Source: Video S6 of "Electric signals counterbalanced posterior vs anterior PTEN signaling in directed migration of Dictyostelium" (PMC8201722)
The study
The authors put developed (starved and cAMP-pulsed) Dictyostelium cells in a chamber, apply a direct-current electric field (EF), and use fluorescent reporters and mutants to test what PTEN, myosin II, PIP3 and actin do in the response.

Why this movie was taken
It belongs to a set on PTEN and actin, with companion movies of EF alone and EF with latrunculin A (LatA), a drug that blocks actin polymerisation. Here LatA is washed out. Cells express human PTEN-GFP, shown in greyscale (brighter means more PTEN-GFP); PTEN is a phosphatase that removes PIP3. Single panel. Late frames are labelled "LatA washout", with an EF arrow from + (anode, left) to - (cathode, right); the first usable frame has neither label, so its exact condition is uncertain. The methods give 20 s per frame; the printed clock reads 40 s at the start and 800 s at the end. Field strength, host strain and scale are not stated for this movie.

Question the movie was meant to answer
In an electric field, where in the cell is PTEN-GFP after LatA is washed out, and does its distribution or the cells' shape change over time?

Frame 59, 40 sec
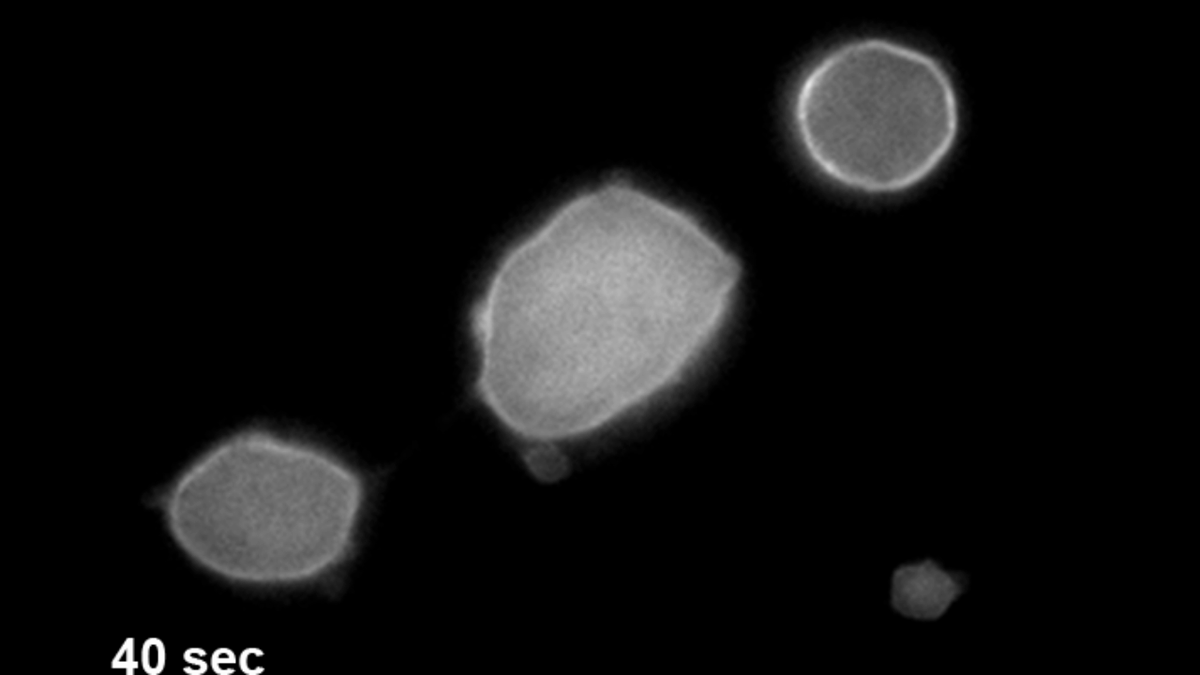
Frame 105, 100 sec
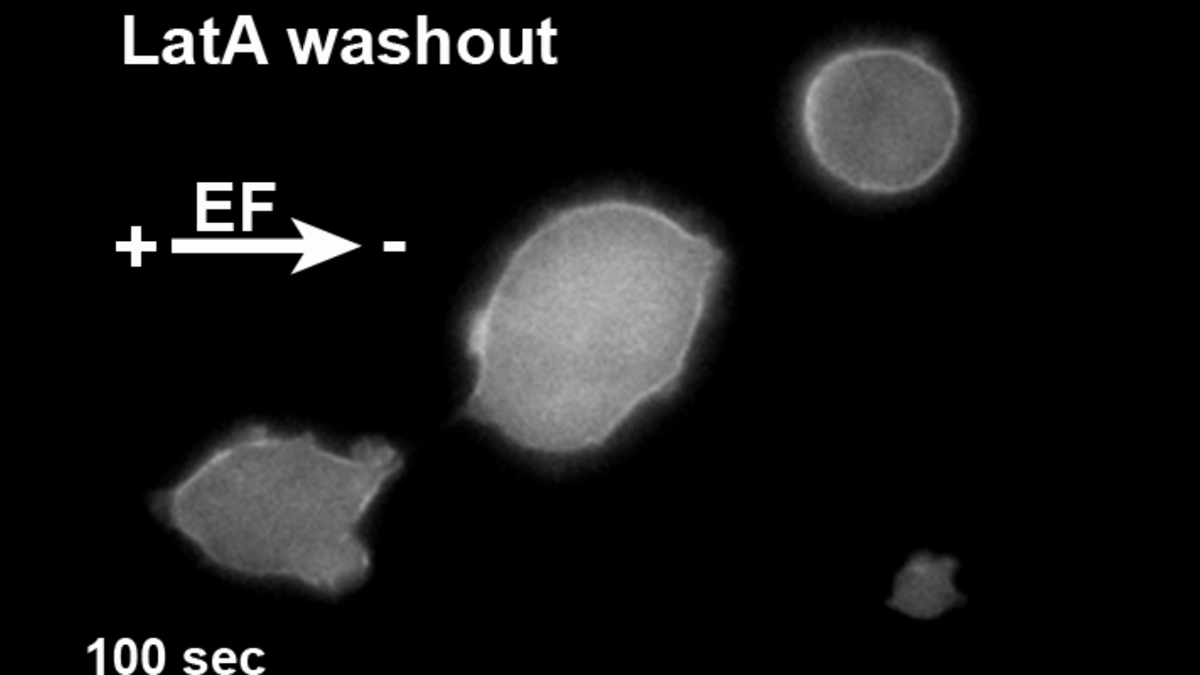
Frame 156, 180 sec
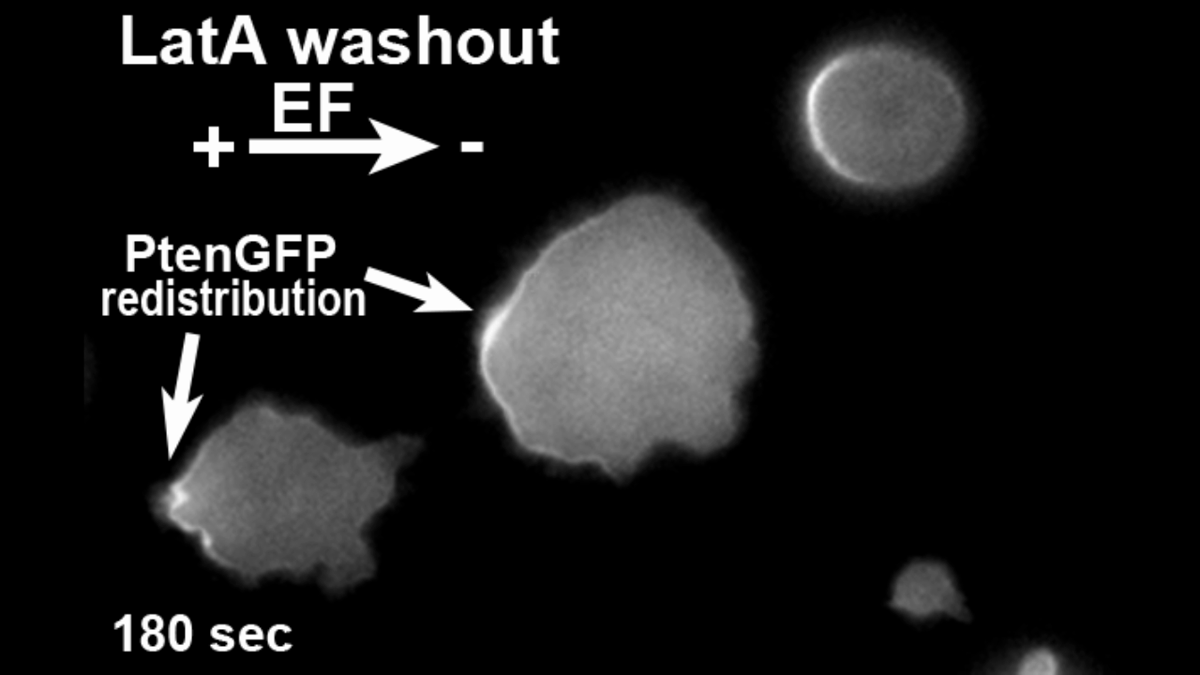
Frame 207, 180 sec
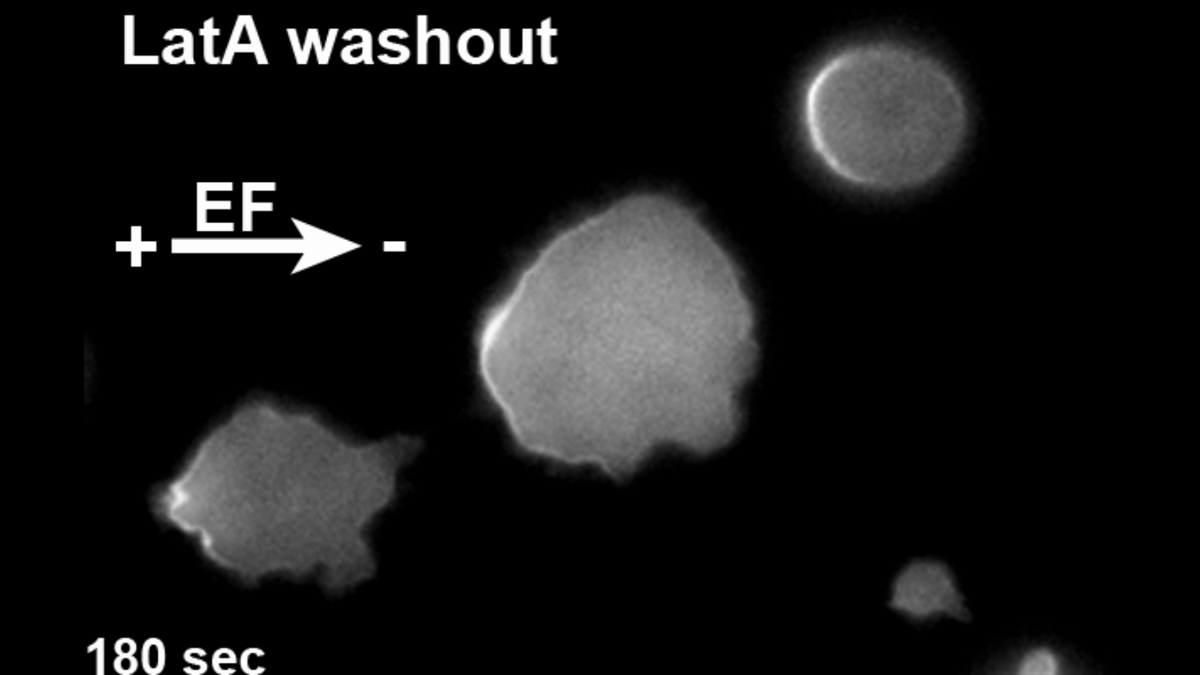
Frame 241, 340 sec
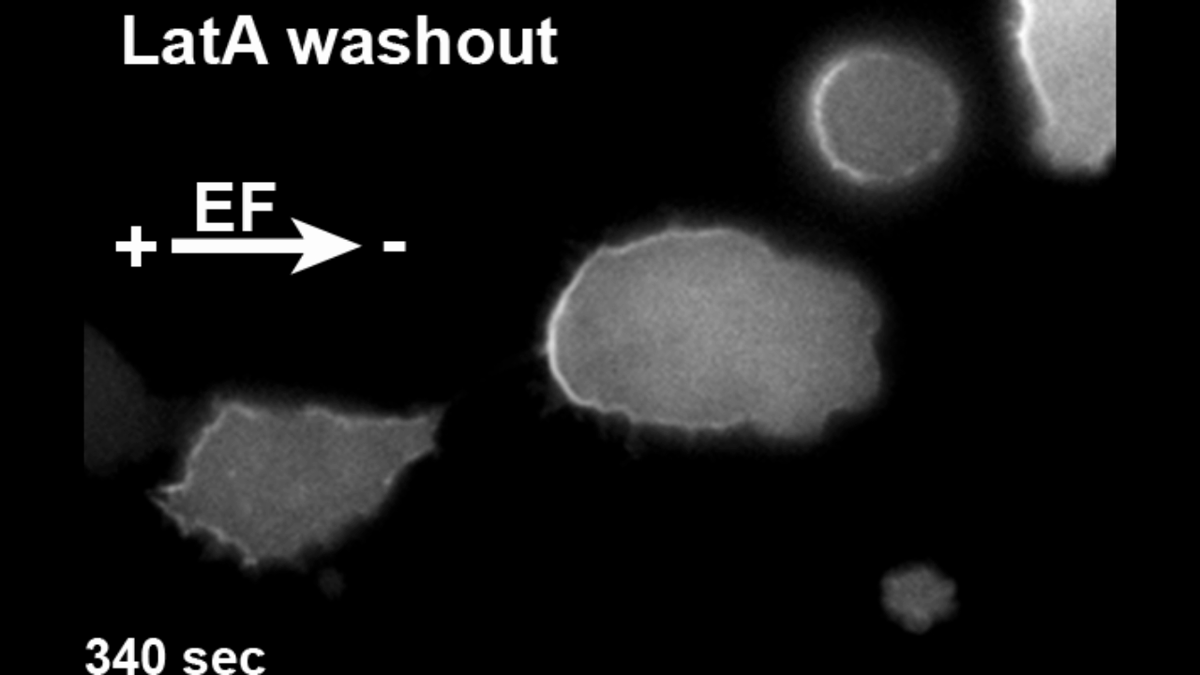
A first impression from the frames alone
PTEN-GFP becomes strongly anode-polarised in three differently shaped cells within about one 20 s interval. Frames: at 140 s rims are weak and broadly distributed, with only a mild bias in the round cell. At 180 s all three cells have a bright anode-facing arc, and the earlier notes place the step between 160 and 180 s. Protrusion had already restarted by 100 s, so the switch does not simply follow the first actin recovery. Established: PTEN cycles between cytosol and membrane, and mutual inhibition with PIP3 can give switch-like behaviour. Inference: a shared trigger (field onset, drug falling below a threshold, or a secreted cAMP pulse shared by developed cells) acts on a bistable system. The overlay layout also changes here, so an edit or focus step must be excluded.

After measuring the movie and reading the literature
Three cells polarise PTEN together after drug washout
After an actin-blocking drug is washed away in an electric field, all three measured amoebae in one field gather the protein PTEN on the side facing the positive electrode within the same 20-second interval, a timing the source paper already shows.

What is missing comes first: there is no second PTEN washout movie, no actin or PIP3 marker, no z-stack and no record of flow. The timing can be tested here; the cause cannot.

The timing holds. In 3 of 3 measured cells the largest anode-ward rise of PTEN-GFP between 40 and 540 s falls between the 160 and 180 s images, with index steps of 0.29, 0.23 and 0.58. The same kind of measure in three drug-treated cells of Video S5 never changes by more than 0.11 between frames. The overlay change at this point is cosmetic, since the later files hold one 180 s image, and a nearby fragment keeps its brightness. The round cell had leaned toward the anode since 60 s, so for it the step is a strengthening.

At 160 s something else may happen. The rim falls relative to the interior in 3 of 3 cells, and the interior brightens by 17 and 21% in two. I first took this as PTEN leaving the membrane everywhere. Absolute values weaken that: the left cell's anode rim becomes brighter, the round cell's rim drops clearly only at the anode, and only the large cell dims on every side, without a brighter interior. The round cell's interior also rose at 80 s without any event. A focus change in that frame is a fair alternative, although it cannot create the later polarity.

The source paper already contains the main result. Fig. 4c,d shows this field at 160 and 180 s, and Fig. 4g plots the mean rise, with onset at 122 s and peak at 181 s. The text describes a continuous field, which argues against field onset as the trigger. The narrow spread of those times makes near-simultaneous stepping in neighbours expected. What the paper does not state is the count: three of three in one interval.

The likeliest cause is the shared medium change: actin recovers in neighbours at about the same time, and the waiting field then places PTEN. This is inference. Protrusion had restarted by about 100 s, so first actin recovery is not enough. A shared signal with brief PTEN release has precedents in PMC8415421 (shear flow or chemoattractant) and PMC6203803 (cAMP) and stays possible. A bistable switch is untested: PMC3199247 reports about 60 s for spontaneous PTEN rises, and one 20 s gap cannot tell a switch from a fast graded rise.

The claim covers three cells in one movie. Imaging at 1-2 s with z-stacks and a membrane marker would settle the dip.

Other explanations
Shared signal causing brief global PTEN release, then anode-side return (20%). For: rim/core falls in 3 of 3 cells at 160 s and core rises in 2 of 3; PMC8415421 and PMC6203803 give precedents. Against: absolute rim is not lower all round in 2 of 3 cells, the left anode rim rises, the large core is unchanged, and it is one frame. Trigger (washout shear or cAMP) untested.

Focus change at 160 s sharpening an otherwise faster or more gradual rise (20%). For: the round cell looks smaller and sharper, and its core also rose at 80 s. Against: fragment and left-cell edges are steady. It cannot make the polarity, since 180 s exceeds 140 s in 3 of 3 cells by 0.26-0.41 and P stays high at 200 s.

Field onset at 160-180 s (under 5%): text says continuous; Fig. 4 legend says time zero.

Chance coincidence (under 5%): about 1 in 600 for three independent cells over about 25 intervals, a rough post hoc figure.

Splice or contrast edit (under 5%): cells and fragment run on smoothly, but raw data were not available.

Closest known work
PMC8201722 (opened): nearest, the same movie. Same: washout under field, the 160/180 s pair, onset and peak times with small spread. Left as new: only that the largest step falls in one interval in 3 of 3 neighbours, plus an unproven dip at 160 s.

PMC3199247 (opened, passages): PTEN switching between cytoplasm and one membrane side during latrunculin recovery. Differs: no field; mean rise 60 s, not under 20 s.

PMC8415421 (opened, passages): states that shear flow or chemoattractant sends PTEN from cortex to cytosol before bias appears, and that LatA blocks the shear response. Differs: no field or washout; Artemenko 2016, which it cites, was not read.

PMC6203803 (opened, passages): PTEN/PIP3 bistability and transient PTEN loss after uniform cAMP. Differs: Dictyostelium PTEN; it found no detectable membrane binding of human PTEN in LatA-treated pten-null cells.

PMC8942472 (opened, passages): field effects on cortical waves; no PTEN washout seen.

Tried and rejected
Fixed-depth rim measure failed on blurred edges and contacts; replaced in a check. First S5 run put two seeds on one cell; redone. My first reading made the global release the main explanation; absolute grey levels do not support it in 2 of 3 cells, so it is now a rival. Exposure flicker rejected by the fragment. Splice at the overlay change rejected: the later files hold one 180 s image.

